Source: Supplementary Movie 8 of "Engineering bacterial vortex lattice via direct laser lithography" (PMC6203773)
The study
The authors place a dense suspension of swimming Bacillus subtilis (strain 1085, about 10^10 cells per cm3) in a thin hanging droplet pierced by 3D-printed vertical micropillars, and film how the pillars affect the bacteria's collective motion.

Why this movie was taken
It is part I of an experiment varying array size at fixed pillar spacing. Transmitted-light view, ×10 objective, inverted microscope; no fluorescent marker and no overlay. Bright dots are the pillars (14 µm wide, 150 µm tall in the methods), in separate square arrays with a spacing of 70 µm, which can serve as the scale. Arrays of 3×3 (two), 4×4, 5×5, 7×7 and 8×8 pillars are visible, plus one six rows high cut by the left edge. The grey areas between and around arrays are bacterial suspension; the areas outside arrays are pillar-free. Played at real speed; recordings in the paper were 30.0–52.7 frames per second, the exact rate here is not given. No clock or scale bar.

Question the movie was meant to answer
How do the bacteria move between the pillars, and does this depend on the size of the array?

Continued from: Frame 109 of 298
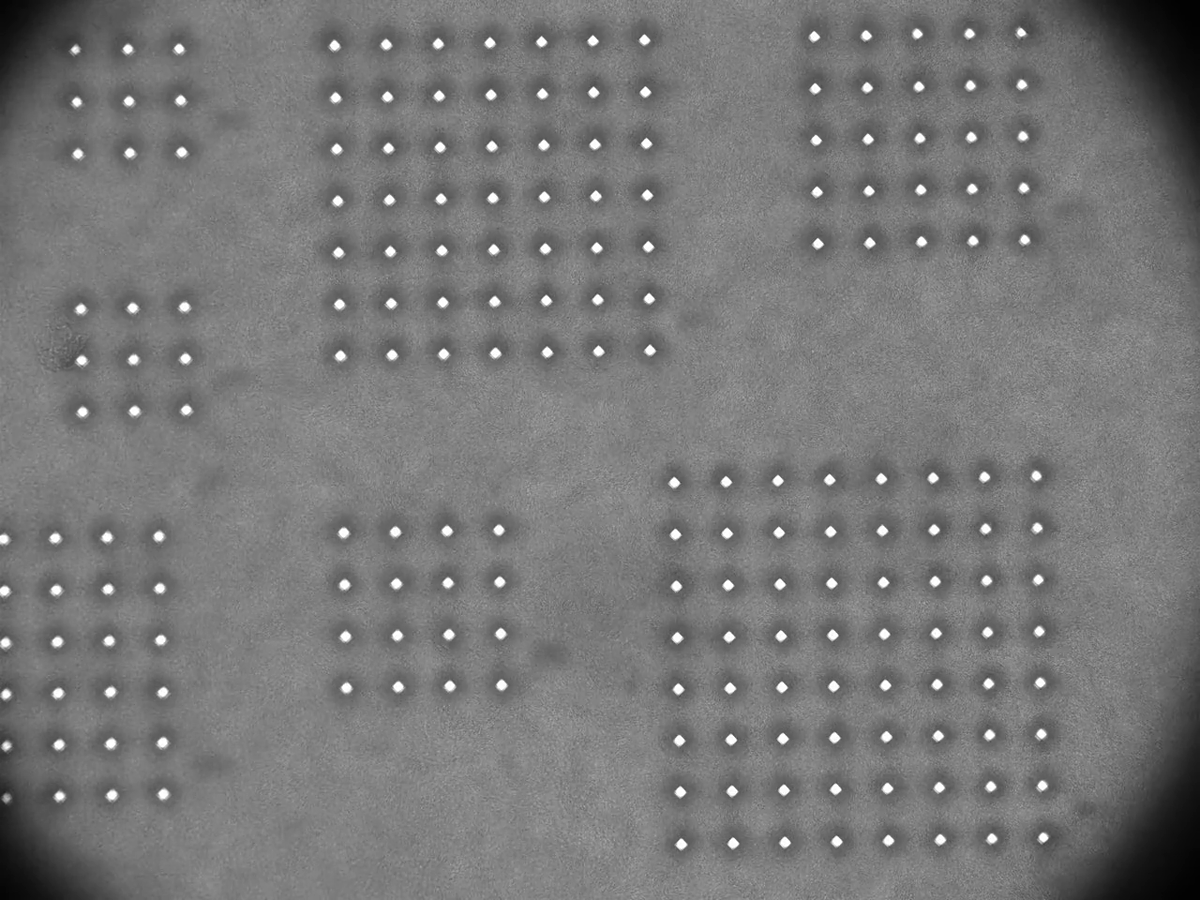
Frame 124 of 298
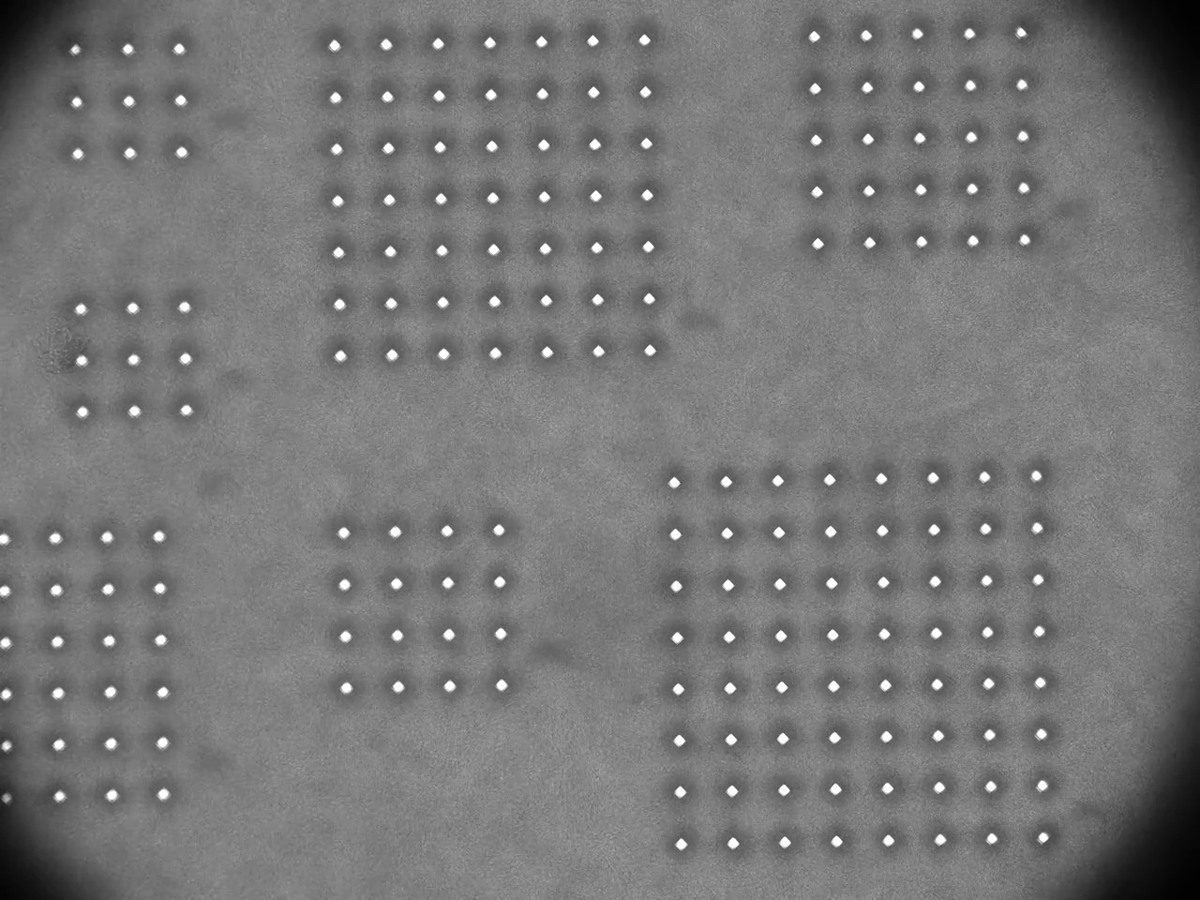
The bacteria in the 4×4 array recover complete alternation: all nine compartments again turn opposite to their neighbours, in the same arrangement as at the start of the movie. A returning arrangement suggests that something in this array, perhaps flow along its edges, favours one of the two possible checkerboards. The upper 3×3 array alternates fully too, while the 7×7 slips to about 70% of pairs opposed and the 8×8 remains a little over 60%.

The pillars now seem to hold back material that flow was carrying. The granular clump, which had covered some 20–30 µm in each recent interval, shifts by no more than about 10 µm and stays beside the middle-row edge pillar of the lower 3×3 array, so contact is now more likely than sliding past at another depth. A local flow reversal by swimmers could also stop it. The speck beside the 8×8 array is faint but still advances about 23 µm, so its own stream has not stopped. The dark zone between the 4×4 and 8×8 arrays persists while its mottling shifts, consistent with bacteria stirring a denser or thicker region.

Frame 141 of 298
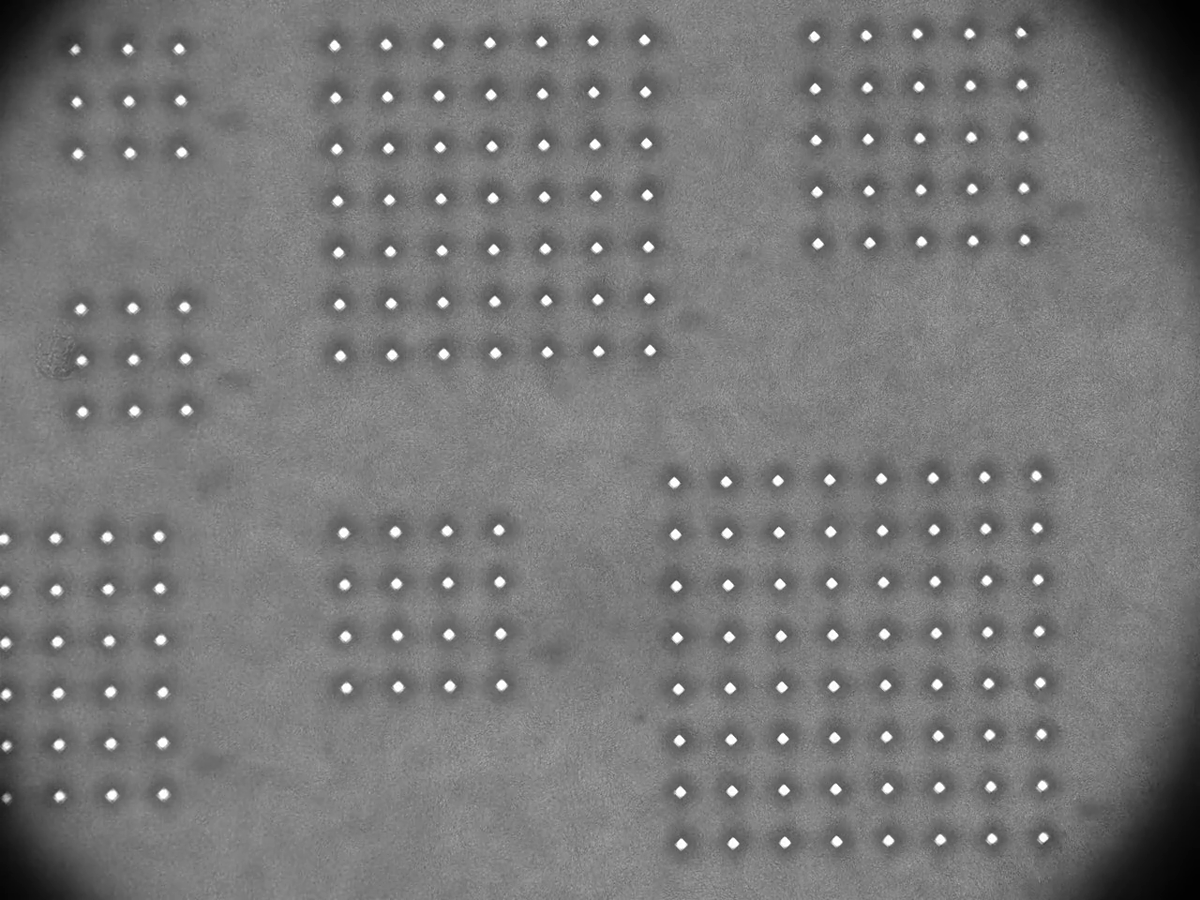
The bacteria hold alternating rotation in the upper 3×3 array for another third to half a second, with all four compartments opposed to their neighbours, while the 4×4 array begins to lose it. About three quarters or fewer of the 7×7 pairs and two thirds of the 8×8 pairs are opposed. In the 8×8 array, patches of good alternation meet out of step, so compartments along their border turn with their neighbours instead of against them; separate patches that ordered independently would produce this.

Flow still runs beside the 8×8 array's outer column, where the speck reappears clearly and advances about 25 µm roughly parallel to it, or about 45–80 µm/s at the paper's frame rates. Over the same interval the clump creeps only about 10–15 µm past the middle-row edge pillar of the lower 3×3 array, which makes it more likely that the pillar is holding it. It also looks narrower, so it may be pivoting or deforming around the pillar, although the halo obscures its edge.

The broad dark zone between the 4×4 and 8×8 arrays keeps its darkness, so a lasting thicker or denser region remains the likelier reading.

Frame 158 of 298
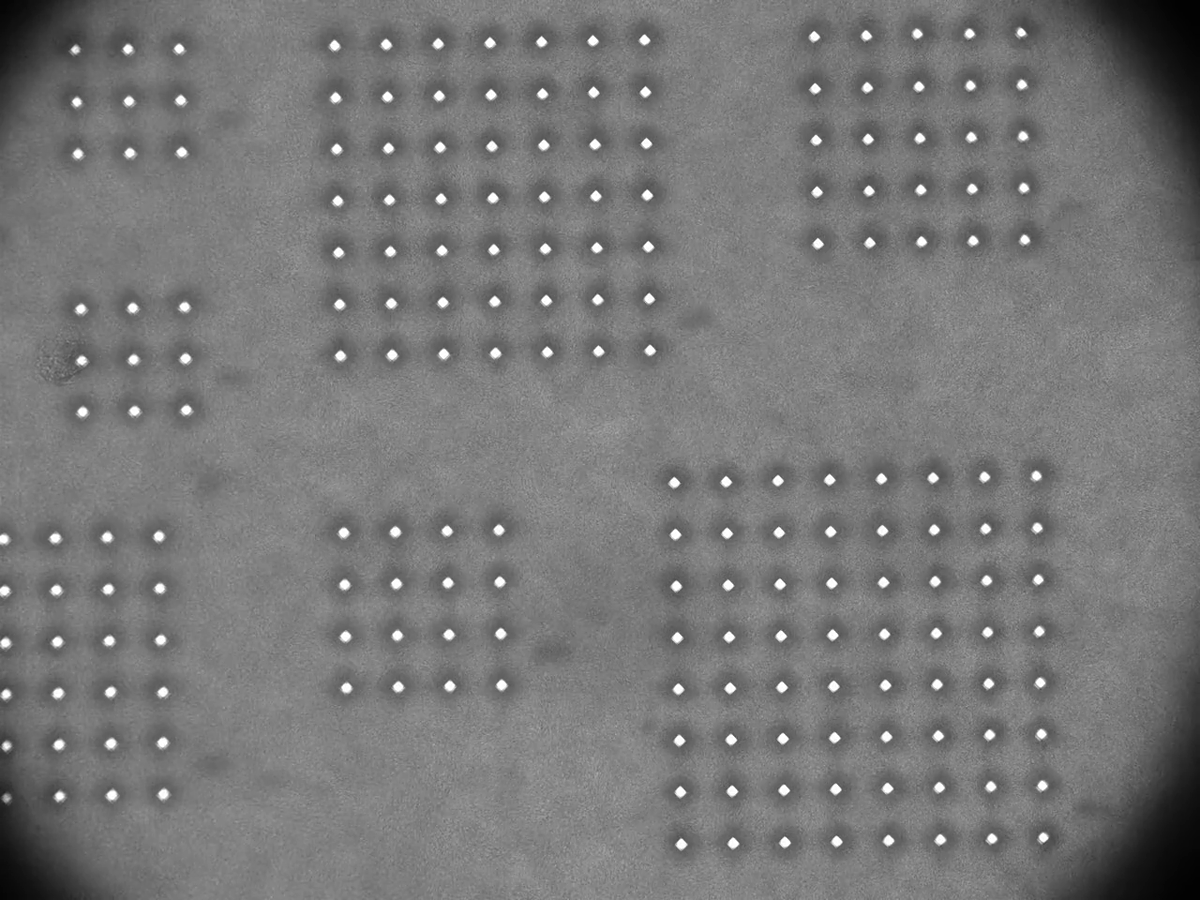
The bacteria shift their order between arrays again: the lower 3×3 now alternates in nearly all its pairs, while the 4×4 array loses its pattern, with only a little over half its neighbours opposed. The smaller arrays thus keep gaining and losing their checkerboards. The 8×8 array has about 60–70% of pairs opposed, in local patches that are out of step with one another rather than one array-wide pattern.

The pillar still appears to hold the clump. Beside the middle-row edge pillar of the lower 3×3 array, the clump shifts by only about 5 µm, although it looks darker and more compact. That would fit flow pressing it against the pillar, but a change of focus could look the same. It shows no further narrowing, so my suggestion that it was pivoting or deforming around the pillar loses support.

The speck beside the 8×8 array fades, slows to about 15–20 µm, roughly 30–60 µm/s at the paper's frame rates, and turns obliquely toward the outer column. The bacteria around it move at a similar pace and direction, so it probably follows their local stream. In the open suspension faint mottling rearranges again, consistent with continuing stirring.

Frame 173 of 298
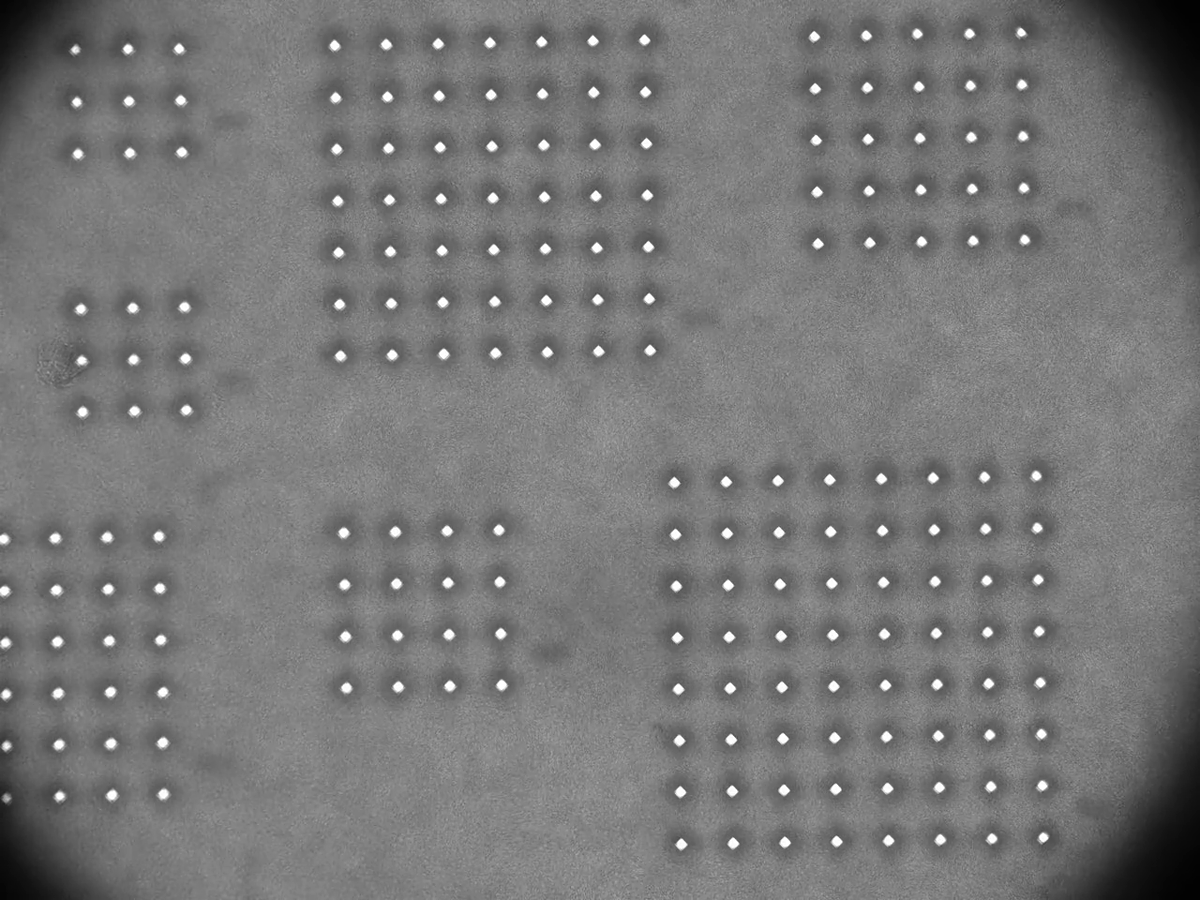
The bacteria in the 8×8 array are at their least ordered so far, with only about 55–63% of neighbouring compartments opposed and 13 of 49 reversing since the last interval. The 4×4 array swings the other way and regains alternation in about four fifths of its pairs, and the 7×7 keeps about 70%. Array size alone therefore does not predict order over half a second.

Between the 5×5 and 8×8 arrays, a faint oblique dark band forms partway through the interval and weakens by its end. Swimmers that briefly align or crowd, then get turned by their own flow, would produce this. The printed smudges beside several arrays also change outline and darkness, probably because the changing suspension refracts and scatters light over them.

The clump remains beside the edge pillar of the lower 3×3 array, shifting by no more than about 5 µm. It becomes paler and looser again, so its earlier darkening was more likely a change of focus or light scattering than compression by flow. The speck advances about 12 µm toward the 8×8 array's outer column, roughly 25–45 µm/s, still slower than before, consistent with pillar drag or a weaker local stream.

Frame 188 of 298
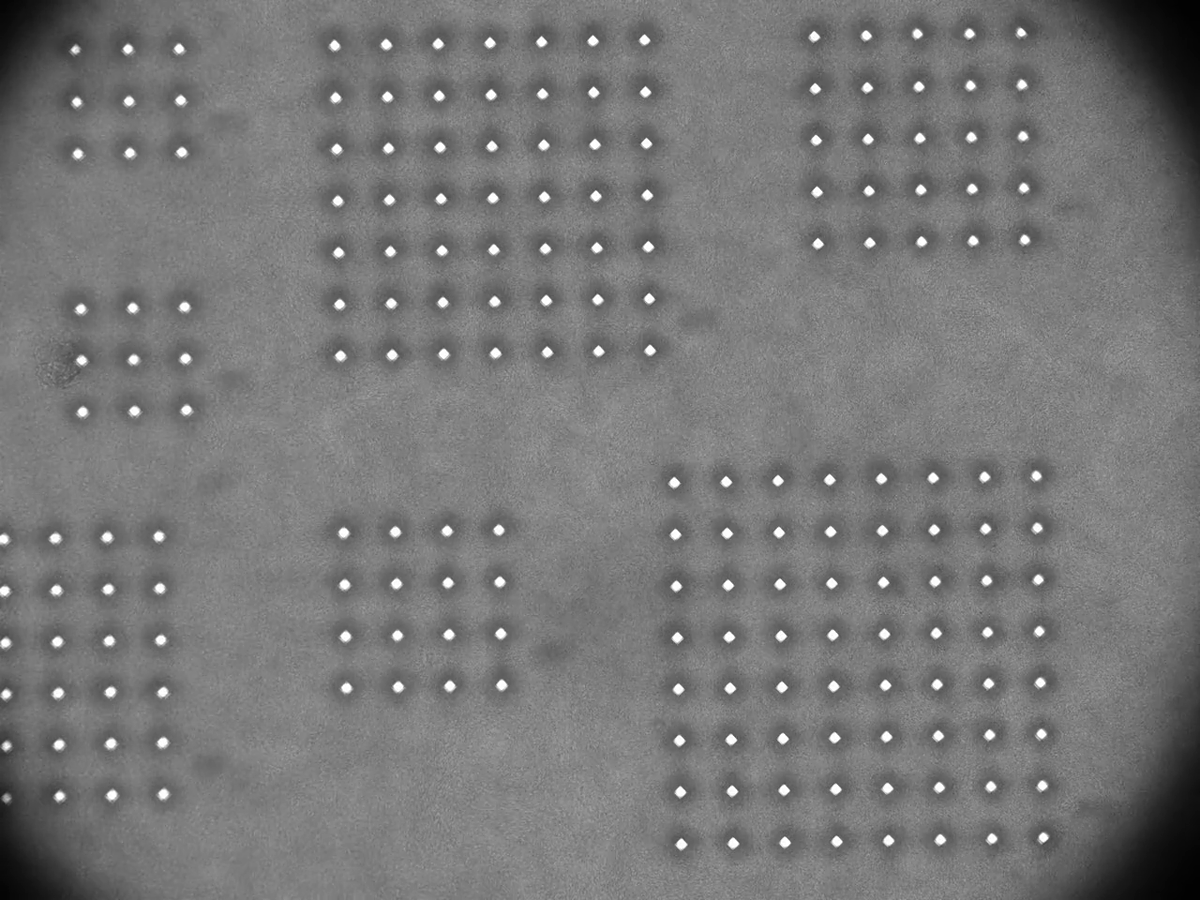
The bacteria between the pillars keep an order that the open suspension does not. In the 7×7 array more than four fifths of neighbours counter-rotate, while the 8×8 stays just under three fifths and the 5×5 near chance. Between the 5×5 and 8×8 arrays, faint light and dark patches tens of micrometres wide rearrange within about 0.3–0.5 s, and none lasts long enough to follow as a jet or vortex by eye. That suits local alignment or crowding that the cells' own flows soon undo.

The clump stays beside the edge pillar of the lower 3×3 array, moving about 5 µm at most, and darkens again. This back-and-forth in contrast without travel favours focus or scattering changes over lasting compaction. The speck beside the 8×8 array's outer column shows little clear advance, unlike its earlier progress. The bacteria right around it also have little net flow, so it has probably met slower fluid, though touching a pillar is possible.

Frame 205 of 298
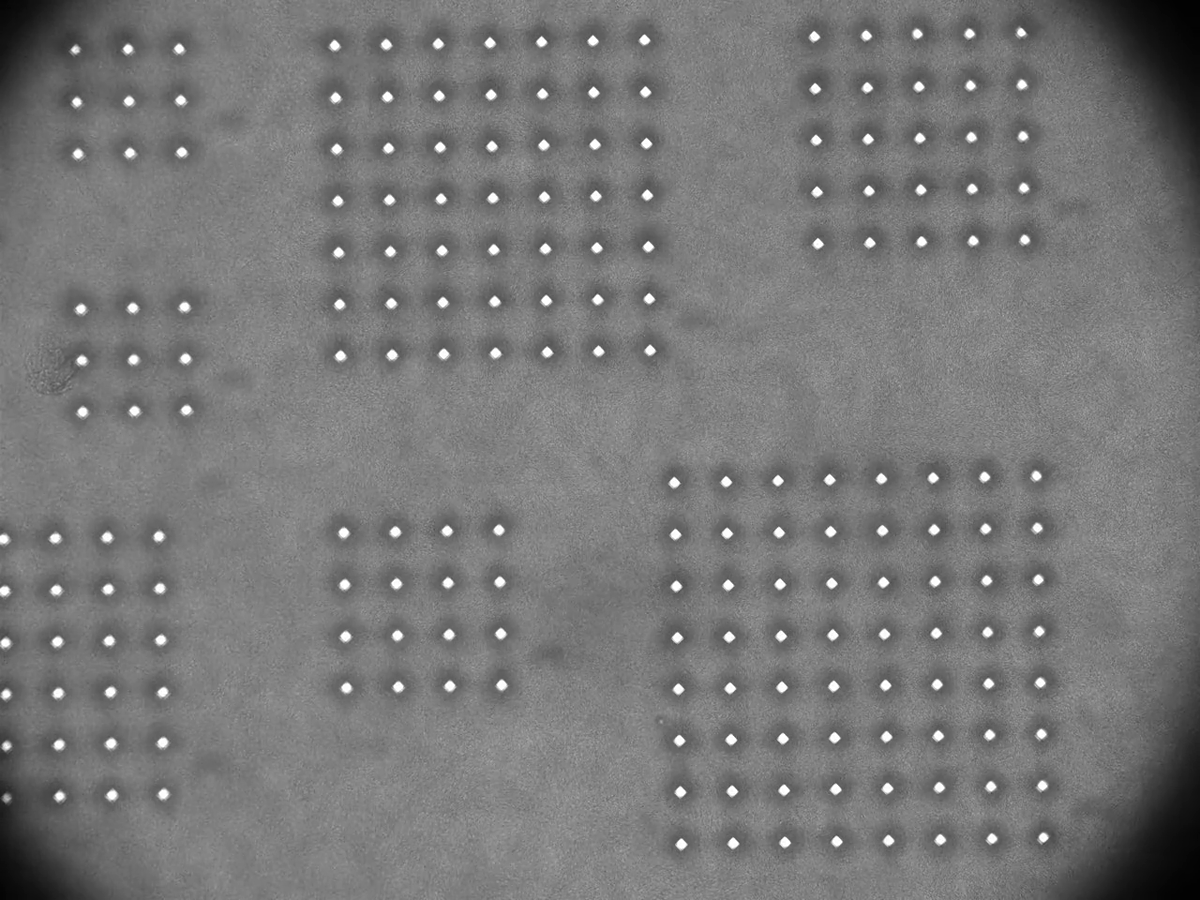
The bacteria in both 3×3 arrays now alternate, the upper fully and the lower in nearly all pairs. In the lower array each compartment turns opposite to the sense it had when the array last alternated, so the whole checkerboard has flipped. Two mirror-image patterns that are equally easy to form, in a system small enough for chance flow to switch it, would explain this. The 7×7 array keeps about four fifths of its pairs opposed, while the 4×4 slips to about three fifths.

The clump is not firmly stuck to its pillar, because local flow now seems to ease it outward. Beside the middle-row edge pillar of the lower 3×3 array, it shifts about 10 µm away from the array and slightly along its edge, roughly 15–35 µm/s at the paper's frame rates. Neighbouring swimmers may be pushing fluid outward there; the clump also becomes paler and more granular, so a pivot or change of depth could account for part of the shift. The speck beside the 8×8 array's outer column stays nearly in place but changes from dark to a small bright point, probably crossing focus.

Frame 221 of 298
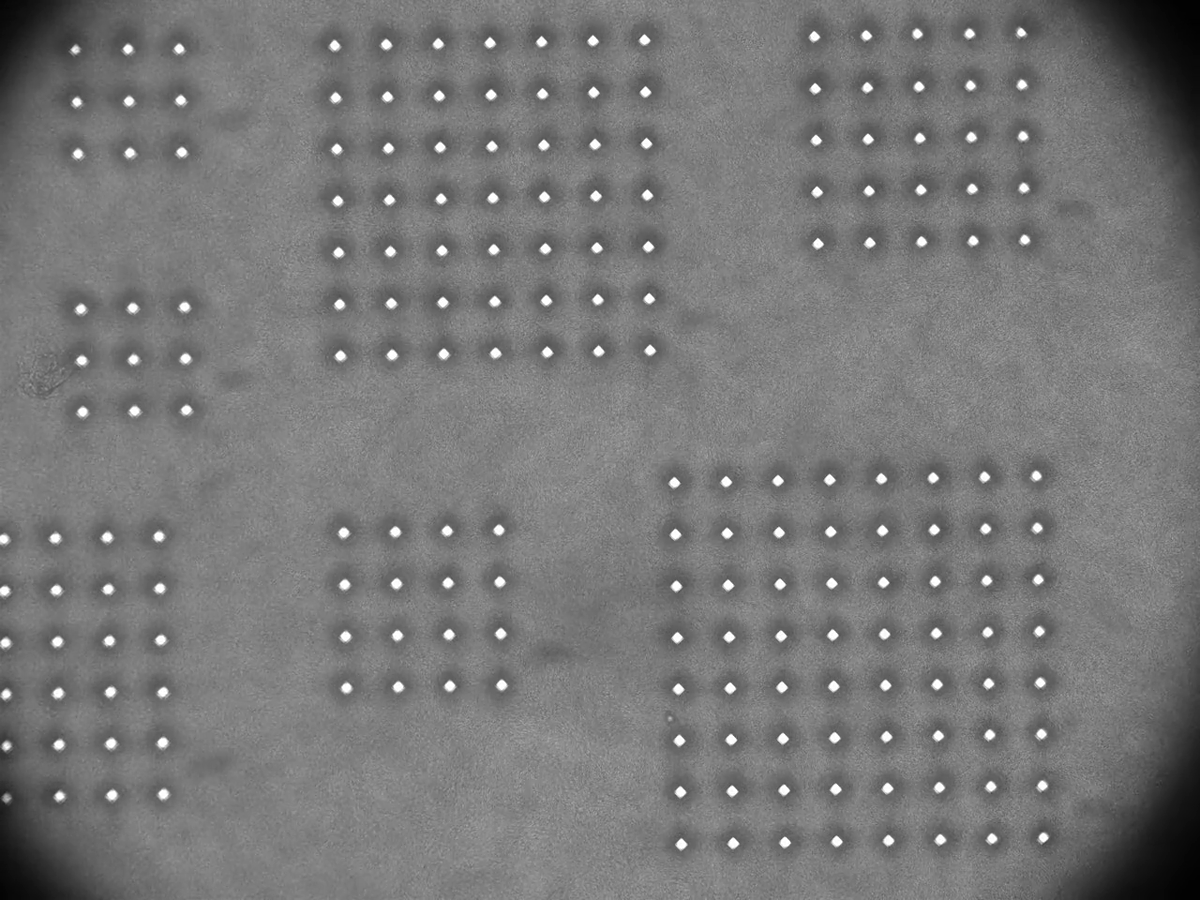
Local flows beside the arrays move the two tracers in opposite directions. The speck beside the 8×8 array resumes moving, but turns inward: it advances about 14 µm, or roughly 25–45 µm/s at the paper's frame rates, toward the gap between two neighbouring pillars of the outer column. Over the same interval the clump moves up to about 10 µm outward from the lower 3×3 array. One uniform drift cannot do both, so the speck's earlier halt was probably not firm attachment. The bacteria just around the speck also flow inward, so their local stream probably carries it.

The clump now draws out a narrow straight edge toward the middle-row pillar, and curved strands show inside it, as if one side were snagged while the rest is pulled away; turning or a change of depth could add to this. The upper 3×3 array still alternates fully, and three quarters of the 7×7 pairs and about two thirds of the 8×8 pairs are opposed. In the open suspension above the 8×8 array, a diffuse dark patch fades, consistent with continued bacterial stirring.

